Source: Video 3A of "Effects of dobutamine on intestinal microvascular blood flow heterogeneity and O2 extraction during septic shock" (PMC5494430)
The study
The authors induce septic shock in anaesthetised, ventilated female Landrace pigs by cecal ligation and puncture plus fecal peritonitis, resuscitate them with fluids and norepinephrine, and randomise them to a fixed dose of dobutamine (5 µg/kg/min) or placebo. They follow small-vessel blood flow in the gut and under the tongue, with blood gases and lactate.

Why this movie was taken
It is an example of intestinal microcirculation in the dobutamine group 6 h after the start of resuscitation (T6H); other videos show baseline and the time of shock. It was filmed live with a handheld sidestream dark-field (SDF) camera, greyscale and without a dye; blood-filled vessels look dark. The file label does not give the site; the view fits jejunal villi, seen through a jejunostomy, rather than serosa. Single panel. Sequences were recorded for 20 s each; frame interval and scale are not given, and no clock or scale bar is visible.

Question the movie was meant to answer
What is the blood flow like in the small vessels of the gut at this time point, and is it the same from one area to the next?

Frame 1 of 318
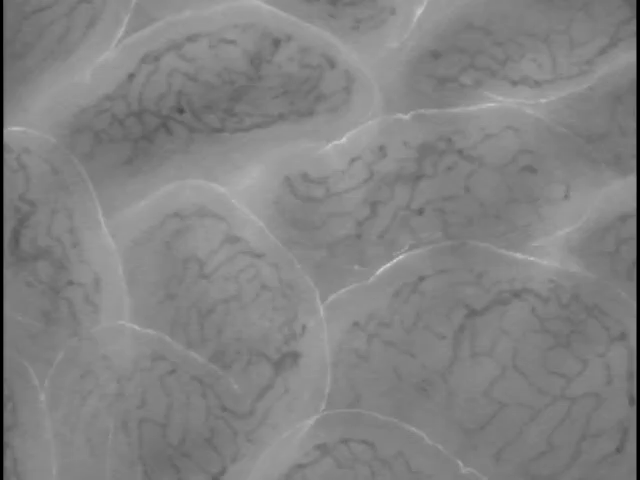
These are most likely jejunal villi packed side by side, each with a pale sleeve of absorptive epithelium around a lamina propria core. Haemoglobin in red cells absorbs the illuminating light, so the dark threads are columns of blood; the epithelium has no vessels and stays pale, and bright lines mark the villus edges. In adult mammals, an arteriole climbs to the villus tip and divides into precapillaries that run along the villus crests; these feed a dense, often hexagonal capillary mesh beneath the epithelium, which drains into venules (PMC11476829). In sepsis, capillaries with stopped or intermittent flow lie close to well-perfused ones (PMC3224481), so oxygen extraction may fail even when total gut flow is adequate. The movie asks how perfusion is distributed six hours into resuscitation with dobutamine, a β-agonist that can raise cardiac output.

At this instant many capillaries contain red cells, so the villi are not broadly emptied of blood. Filling looks uneven: the upper-left villus holds a dense, dark network, whereas the large lower-right villus has a thinner polygonal mesh with wide pale gaps and one thicker vessel arching along its upper side, which could feed or drain the mesh. The pale gaps could be unfilled capillaries, normal spacing or vessels out of focus. A filled capillary may also be stagnant, so flow cannot be judged from one frame.

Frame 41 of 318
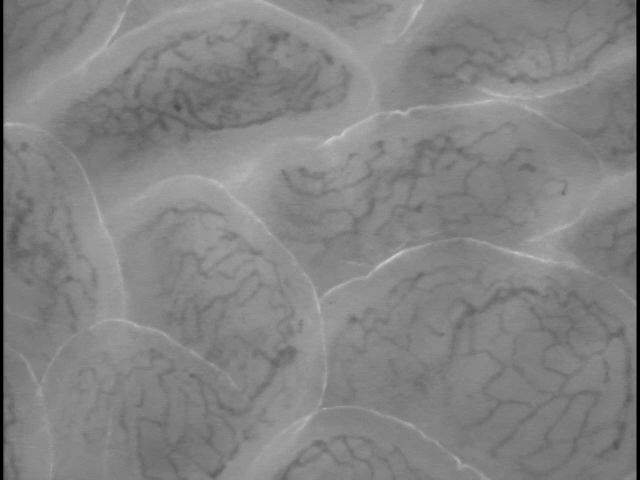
Red cells are streaming through most capillaries of these villi, so the filled vessels are perfused, not merely full. Pale plasma gaps between the cells move along a capillary from frame to frame, each vessel in one steady direction. In the large lower-right villus they run down the long lower branches at about one capillary width per frame. In the upper-left villus a longer gap passes along a steep capillary on its left side between about frames 31 and 42. The sparse lower-right mesh is therefore actively supplied, and its wide pale spaces do not mean that flow is absent.

Flow is not equally good everywhere. In the lower-right villus, cells only creep along a short branch just below the thick vessel. Toward the right end of the upper-left villus, one column slips backward until about frame 30 before moving forward again. Such a reversal fits a capillary bridging two points of nearly equal pressure, but that is a guess. Finer threads look crisper than in the first frame, which is smoother overall, so this is not capillary opening. The dense and sparse networks keep their different layouts.

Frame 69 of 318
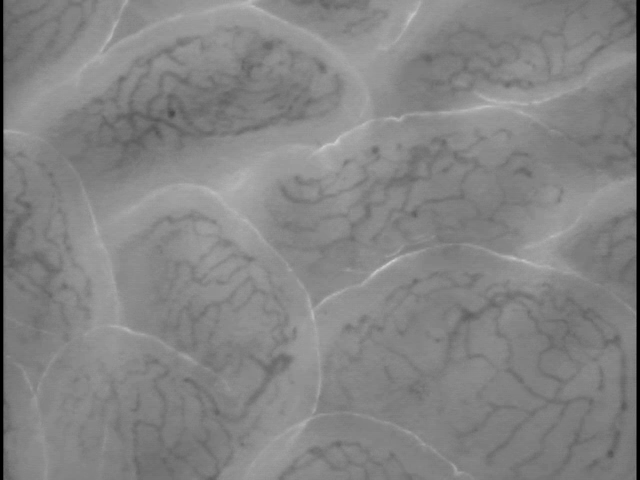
Red cells keep streaming while plasma gaps of different length pass through single capillaries, which explains much of the local fading. In the middle villus one gap runs along the capillary curving round its left end, between about frames 60 and 69, and another has just passed through a neighbour, both at roughly a capillary width per frame. In the upper-left villus a gap travels leftward along the lower-margin column at about half that speed.

In the large lower-right villus, the branch that had been creeping below the thick vessel clears at about frame 45, as a gap sweeps through and cells behind it move fast. That capillary was slow, not closed. A branch on the mesh's left side loses more than half its darkness by the end, while the loop on the right stays filled and nearby vessels stay sharp, so plasma-rich blood is probably entering that branch. Some apparent gaps in the mesh are thus open capillaries carrying few red cells at the moment. The middle villus also sharpens as the tissue drifts, so its general darkening is partly focus. Flow speed already differs between capillaries.

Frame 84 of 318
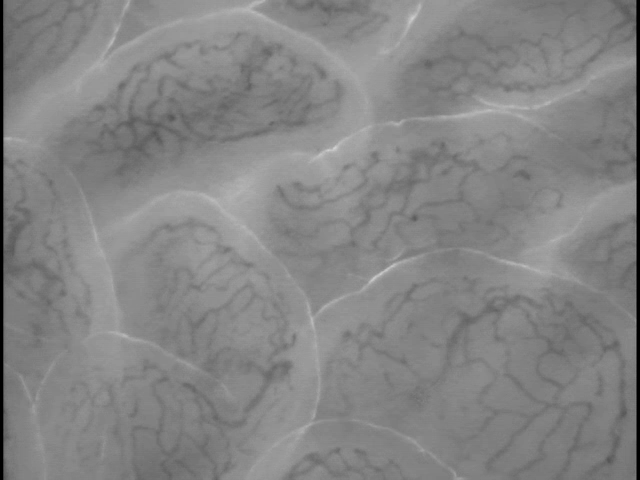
The upper-left villus begins to lose speed along one capillary path near its centre while its neighbours keep flowing. A boundary between plasma and a packed red-cell column creeps forward there and almost stops by about frame 75, and farther along cells slow to about half their earlier pace. A steep capillary on the villus's left side still carries cells past steadily. This is uneven flow within a single villus. A local rise in resistance or a small pressure difference across the path could cause it, but nothing here shows which.

In the large lower-right villus, the faded left branch regains part of its darkness soon after the interval begins. The loop on the right stays filled, so these are separate changes in red-cell content, not a villus-wide loss of inflow. In the upper-left villus the compact dark spot, probably a capillary seen end-on, loses about a quarter of its darkness by frame 83. Fewer red cells could explain this, but the image softens briefly at frames 83 and 84, so depth may contribute. No villus loses its supply.

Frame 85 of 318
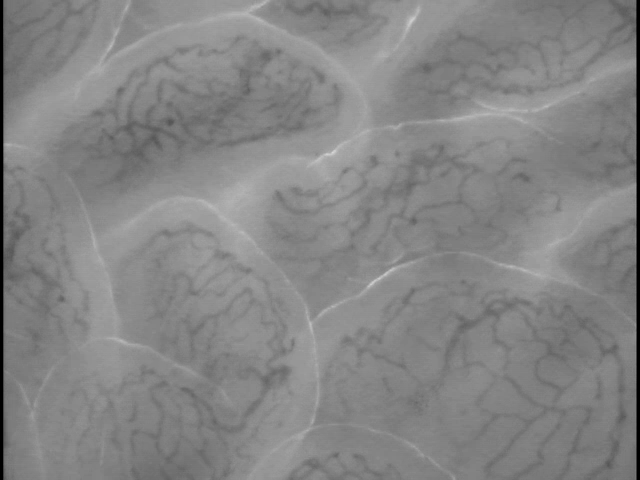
The villi show no real change in perfusion over this single frame. The tissue makes its largest jump of the movie, more in the central-left and upper-left villi than in the upper-right one, and then stays there. The capillaries carry the same blood columns before and after: the lower-right loop, the upper-left spot thought to be an end-on capillary, and the dark point in the middle villus all keep their darkness to within a few percent to a tenth.

Such a jump fits bowel movement or a shift of the handheld camera. In one frame a red-cell column advances by only about a capillary width in most of these vessels, so a change appearing across several villi at once should be read as movement or focus, not as flow. The slowed path in the upper-left villus and the streaming in its neighbours carry on.

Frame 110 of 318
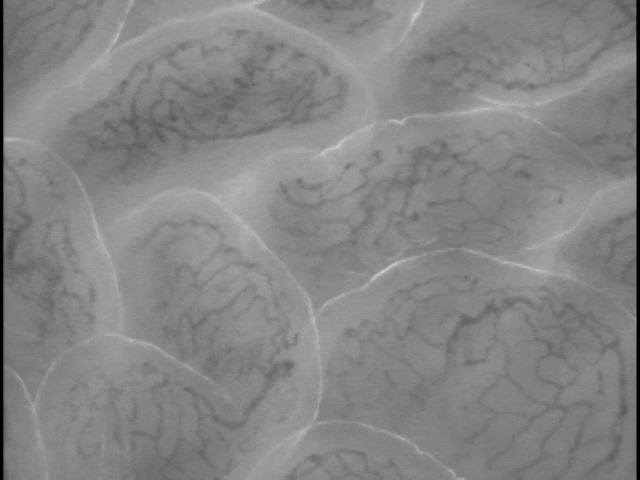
Plasma gaps travel through individual capillaries while the villi as a whole stay supplied. In the middle villus a gap runs down a short capillary at about frames 98 to 103, enters the branch that leads to the dark point, and is passing along it at the end. Blood therefore flows toward that point, which is probably where the capillary turns into the core. In the upper-left villus one gap crosses a steep left-hand capillary at about frames 90 to 99, while another takes longer over a much shorter stretch beside the dark spot. Neighbouring capillaries in one villus thus carry blood at clearly different speeds.

The slowed path near the centre of the upper-left villus still only creeps, with one small step forward near frame 105, although blood continues to flow past in the vessel leading to it. The central-left villus loses a fine loop near its tip while the larger arch and neighbouring threads remain; a plasma-rich stretch is the likely cause, though depth could contribute. The large lower-right villus keeps its loop and moving columns. Uneven filling is at least partly uneven flow at the scale of single capillaries.

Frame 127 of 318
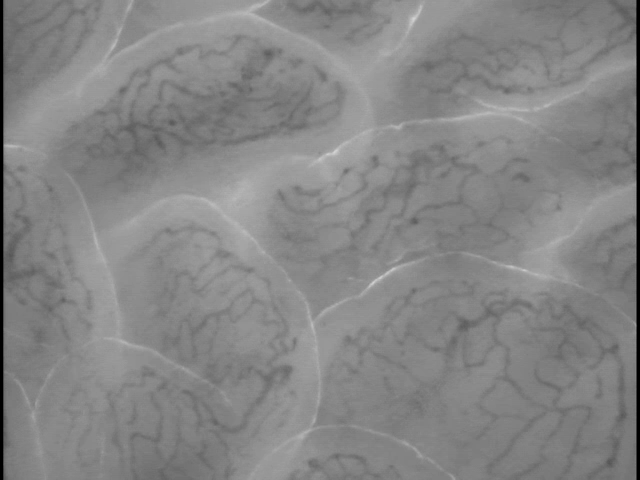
The large lower-right villus stops sending red cells into one branch: from about frame 113 a plasma front enters the capillary that leaves the thick vessel toward the loop, and by the end it has turned that branch pale. The thick vessel stays dark and fast, at roughly one and a half capillary widths per frame, and its blood runs outward into several branches, so it feeds this mesh. A likely explanation is that red cells follow faster neighbours at the branch point and leave mostly plasma for this one; a white cell or pressure difference could also do it, and neither is visible.

In the middle villus the plasma gap reaches the dark point, which nearly vanishes at about frame 112 and is dark again by 117. This fits a capillary seen end-on. The end-on spot in the upper-left villus also pales briefly near frame 120. That villus's lower-margin column keeps its red cells and creeps leftward, while the path near its centre slows further and a capillary toward its right end comes almost to rest. The larger columns show no loss of supply; the failures are in single capillaries.

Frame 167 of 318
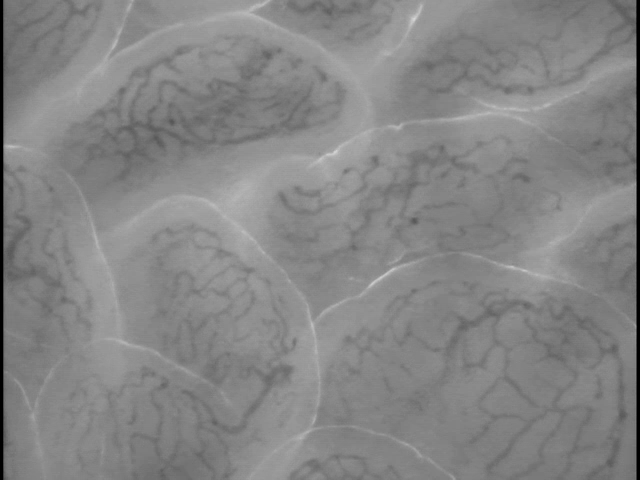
Single capillaries in three villi pause while blood streams past in their neighbours. In the large lower-right villus, the red-cell column runs out of the loop's left limb by about frame 135, leaving plasma, and from about 145 to 165 the few cells in that limb stand still. The right limb keeps flowing, and the branch feeding the loop refills by 147. In the middle villus, a gap runs down the branch to the dark point at about frames 146 to 150; cells there then stand still from about 156. In the upper-left villus the path near the centre decelerates smoothly to a near halt from about frame 155, and the capillary toward the right end does not move appreciably.

The smooth slowing and the moving front show flow itself changing, not focus. Meanwhile gaps still cross the capillaries at the left end of the middle villus, and the thick lower-right vessel stays full and fast, so inflow has not failed. Brief stops beside flowing capillaries fit the intermittent flow described in sepsis (PMC3224481), although healthy networks can also show it. Leukocyte plugs, branch-point pressures or tone could be responsible; the movie cannot tell.

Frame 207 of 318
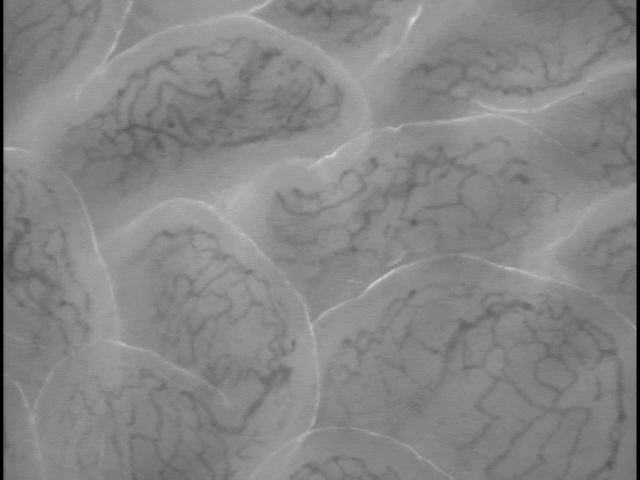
The paused capillaries start again, so none of these three stops was a permanent closure. In the large lower-right villus, a red-cell front runs down the loop's left limb at about frames 165 to 177 and restores a complete dark ring. In the middle villus, the held plasma gap moves on at about frames 169 to 181, and the branch to the dark point fills behind it. In the upper-left villus, the path near the centre stays almost still until about frame 195; then its column accelerates, and a plasma stretch near the centre sweeps out at about 200 to 210.

Another capillary fails as these recover. In the central-left villus, plasma enters an oblique capillary near its middle at about frame 193 and comes to rest by about 205, while nearby capillaries keep streaming. The supply vessel in the lower-right villus remains fast: one gap can be followed along its arch and onward within about 15 frames. The packed column toward the right end of the upper-left villus still does not move appreciably. Heterogeneity is therefore both spatial and temporal, with individual capillaries taking turns to slow or stop inside villi that remain supplied.

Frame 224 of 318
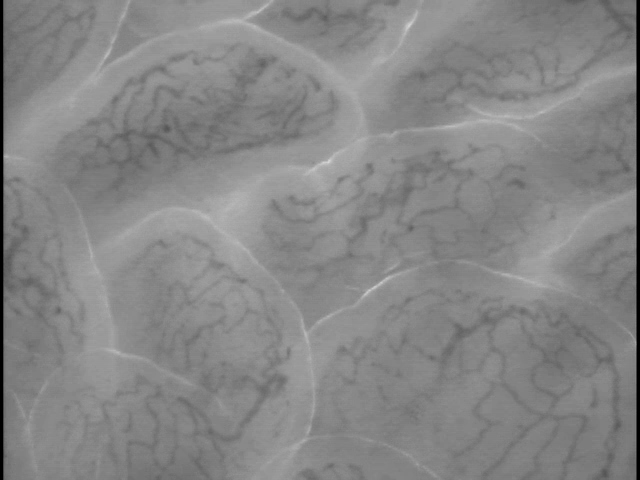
The upper-left villus has regained flow along the path near its centre, where cells now move at least as fast as before the slowdown and a plasma gap enters at about frame 218. Its presumed end-on capillary darkens slightly midway, and the dense network around it stays filled. The column toward the right end remains almost motionless, so recovery is local.

In the central-left villus, the plasma held in the oblique capillary stays in place throughout. A second gap reaches the arching capillary beneath the villus tip near frame 217, and this one moves, so the tip pales because plasma passes through it. In the large lower-right villus, the loop and small polygons lose a little contrast over the last frames. Many vessels there pale together as all the villi shift, so a change of depth is the better explanation for that villus. The local plasma gaps and the shared softening are different events: flow remains present in the supplied villi, with one clear stop in the central-left villus.

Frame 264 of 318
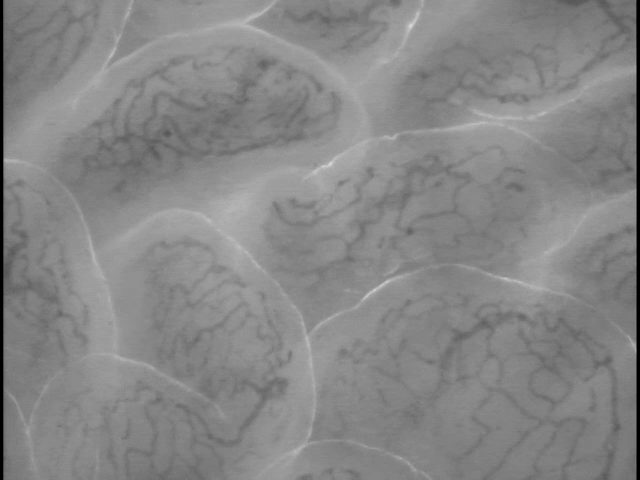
The central-left villus clears its stopped capillary. The plasma held in the oblique vessel, nearly motionless since the last interval, is flushed out within two or three frames at about frame 249, and a gap runs through the next segment downstream at about 251 to 254. The abrupt release is what removal of an obstruction would produce, perhaps a stiff or adherent white cell, but none is seen and a pressure change would also do it. The arch beneath the tip has filled again by about frame 240, after its gap has passed, so that recovery is flow and not refocusing. Near frame 257 plasma enters another small capillary lower in this villus and slows almost to rest.

The upper-left villus carries its plasma gap right along the recovered path by about frame 240, with steady streaming behind it; the column toward its right end stays still. The large lower-right villus recovers contrast across the loop and polygons together, which fits better focus. In the middle villus, a hooked capillary near the right-hand end is pale through most of the interval, although the vessel paths around it persist. The vessels that refill keep their established paths.

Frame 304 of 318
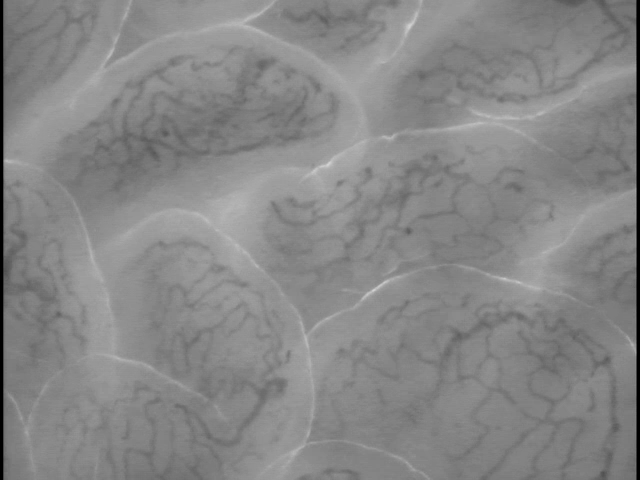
The middle villus refills the hooked capillary near its right-hand end. A plasma-rich stretch passes out at about frames 264 to 270, and red cells then keep the hook dark to the end. The same capillary held red cells earlier in the movie, so this is refilling of an open vessel and not recruitment of a new one; a single recording could not tie it to dobutamine in any case.

In the central-left villus, the plasma in the small lower capillary stands nearly still until about frame 285 and is then washed out, another stop that reverses by itself. In the upper-left villus, cells stream along the recovered path near the centre, while the column toward the right end stays packed and almost still, the most lasting stop in view. In the large lower-right villus the loop stays filled, with only a small gap crossing it near the end, and its long branches run at about a capillary width per frame or more. Supply to the villi holds; what varies is which capillaries take part at a given moment.

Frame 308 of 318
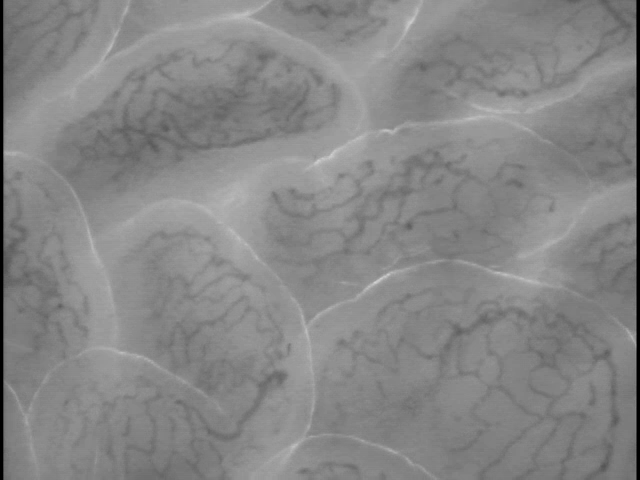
The villi keep their blood moving over these four frames, with no change in which capillaries are supplied. In the large lower-right villus, a short plasma gap enters the branch that carries blood from the thick vessel toward the loop and runs along it, while the loop itself is still filled. The branch is paler for that reason, not because it has closed. In the middle villus the hooked capillary and the dark point stay dark.

All the villi shift together, and the central-left one most. Simultaneous small changes in fine threads across several villi are therefore better read as movement or depth than as flow. The larger columns in the upper-left and lower-right villi stay filled.

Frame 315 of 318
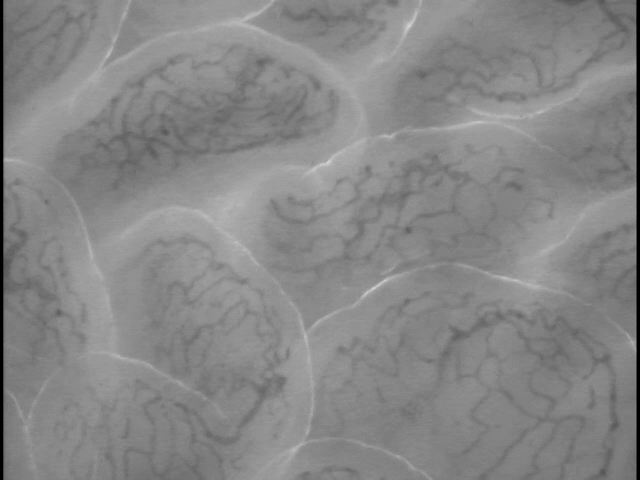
The large lower-right villus passes a plasma gap from its supply branch into the loop. The gap reaches the end of the branch at about frame 313, the branch fills with red cells behind it, and both limbs of the loop then become paler. The order, branch first and loop second, shows blood flowing from the thick vessel through this branch into the loop. The loop's fading is therefore passing plasma, at least in part, and not closure.

In the middle villus the hooked capillary stays full and dark. In the upper-left villus the path near the centre is still moving, while the column toward the right end stays packed and almost still. The left-hand villi shift a little more than the others, so fine threads sharpening there are weak evidence of filling. The larger columns remain filled, and most of the capillaries that can be followed are flowing.

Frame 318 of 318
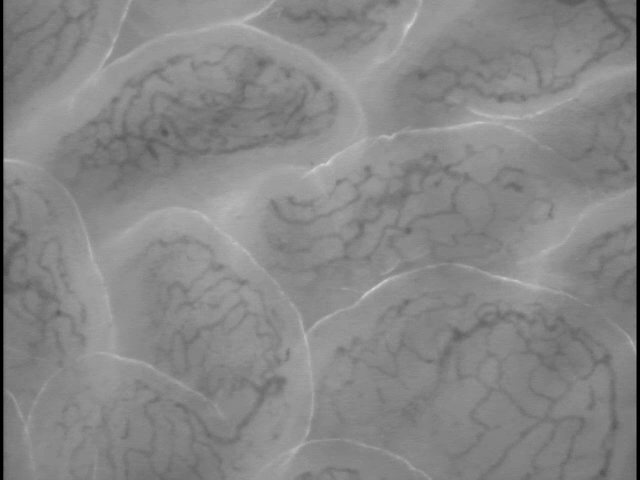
The villi end the recording with most capillaries still carrying moving red cells. In these last frames the loop of the large lower-right villus still holds some of the plasma that has just entered it, while the branch behind it is dark again. In the central-left villus a short branch between the oblique capillaries becomes visible; red cells entering it are a plausible cause, although a small shift could help.

Across the movie, no villus loses its supply, but flow is uneven. Typical speeds in the upper-left villus are about half those in the large lower-right one, so the densely filled villus is the slower and the sparse mesh is briskly perfused. Single capillaries in all the main villi slow, run empty of red cells or stop, and most restart, while neighbours keep flowing; the column near the right end of the upper-left villus had not restarted by the end. This is intermittent, heterogeneous flow on top of preserved supply. Whether dobutamine contributed cannot be read from one recording.

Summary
Jejunal villi (the probable tissue) each carry a capillary mesh beneath a vessel-free epithelial sleeve; red cells in that mesh deliver the oxygen that absorptive cells need. Six hours into resuscitation with dobutamine, every main villus here is perfused: plasma gaps and red cells can be followed moving in one direction in 58 of 62 measured vessel segments of the four main villi. The thick vessel of the large lower-right villus runs fast and sends blood outward into its polygonal mesh, so it acts as a feeder, like the precapillaries known to run along villus crests (PMC11476829). On this preserved supply, single capillaries slow, empty or stop. A path in the upper-left villus slows from about frame 70, nearly halts at about 155 to 190 and restarts by 205. The left limb of the lower-right loop is without most of its red cells from about 135 and refills by 177. A capillary in the central-left villus holds still plasma from about 205 to 249, then clears at once. A column at the right end of the upper-left villus is almost still from about 120 to the end. Some shared changes, such as the lower-right softening near frame 224, are focus.

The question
The movie answers this largely. Flow is continuous in most visible capillaries, at about half to one and a half capillary widths per frame, and the larger columns never fail. It is not the same from area to area. Median speed in the dense upper-left villus is about half that in the sparse lower-right mesh (3.25 against 6.75 pixels per frame), so dense filling does not mean better flow, although tilt can shorten apparent speeds. Within a villus, stopped and streaming capillaries lie side by side, and most stops reverse. Absolute speed is unknown, because neither frame interval nor scale is given; the paper's clips have 310 to 474 frames, so they cannot all last 20 s at one frame rate. If this one ran at 25 frames per second, an assumption, the pauses would last from about half a second to a few seconds, and the longest about 8 s. The baseline and shock clips yield too few trackable capillaries for a fair comparison, although the shock clip shows several slow or still columns. No dobutamine effect can be read from one recording.

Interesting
1. Capillaries take turns to stop and restart beside flowing neighbours, in all the main villi. Intermittent flow next to well-perfused capillaries is typical of sepsis (PMC3224481), but healthy villi may show some too. That stops occur is nearly certain; their cause is not. Labelled leukocytes and platelets, with the same analysis in sham animals, would separate plugging from pressure or tone.

2. Branches can lose red cells while their feeder stays full, as in the capillary leading to the lower-right loop (frames 113 to 147). Unequal sharing of red cells at branch points would do this and would lower oxygen delivery without closing a vessel. Confidence is moderate. Labelled red cells with a plasma dye, and velocity in both daughter branches, would test it.

3. The densely filled villus is slower than the sparse one. Slow flow could keep more red cells in view, or the two may be seen from different sides. Confidence in the speed difference is moderate, in its cause low. Depth-resolved imaging with oxygen saturation in the same capillaries would show whether the slower villus extracts more oxygen or is short of it.

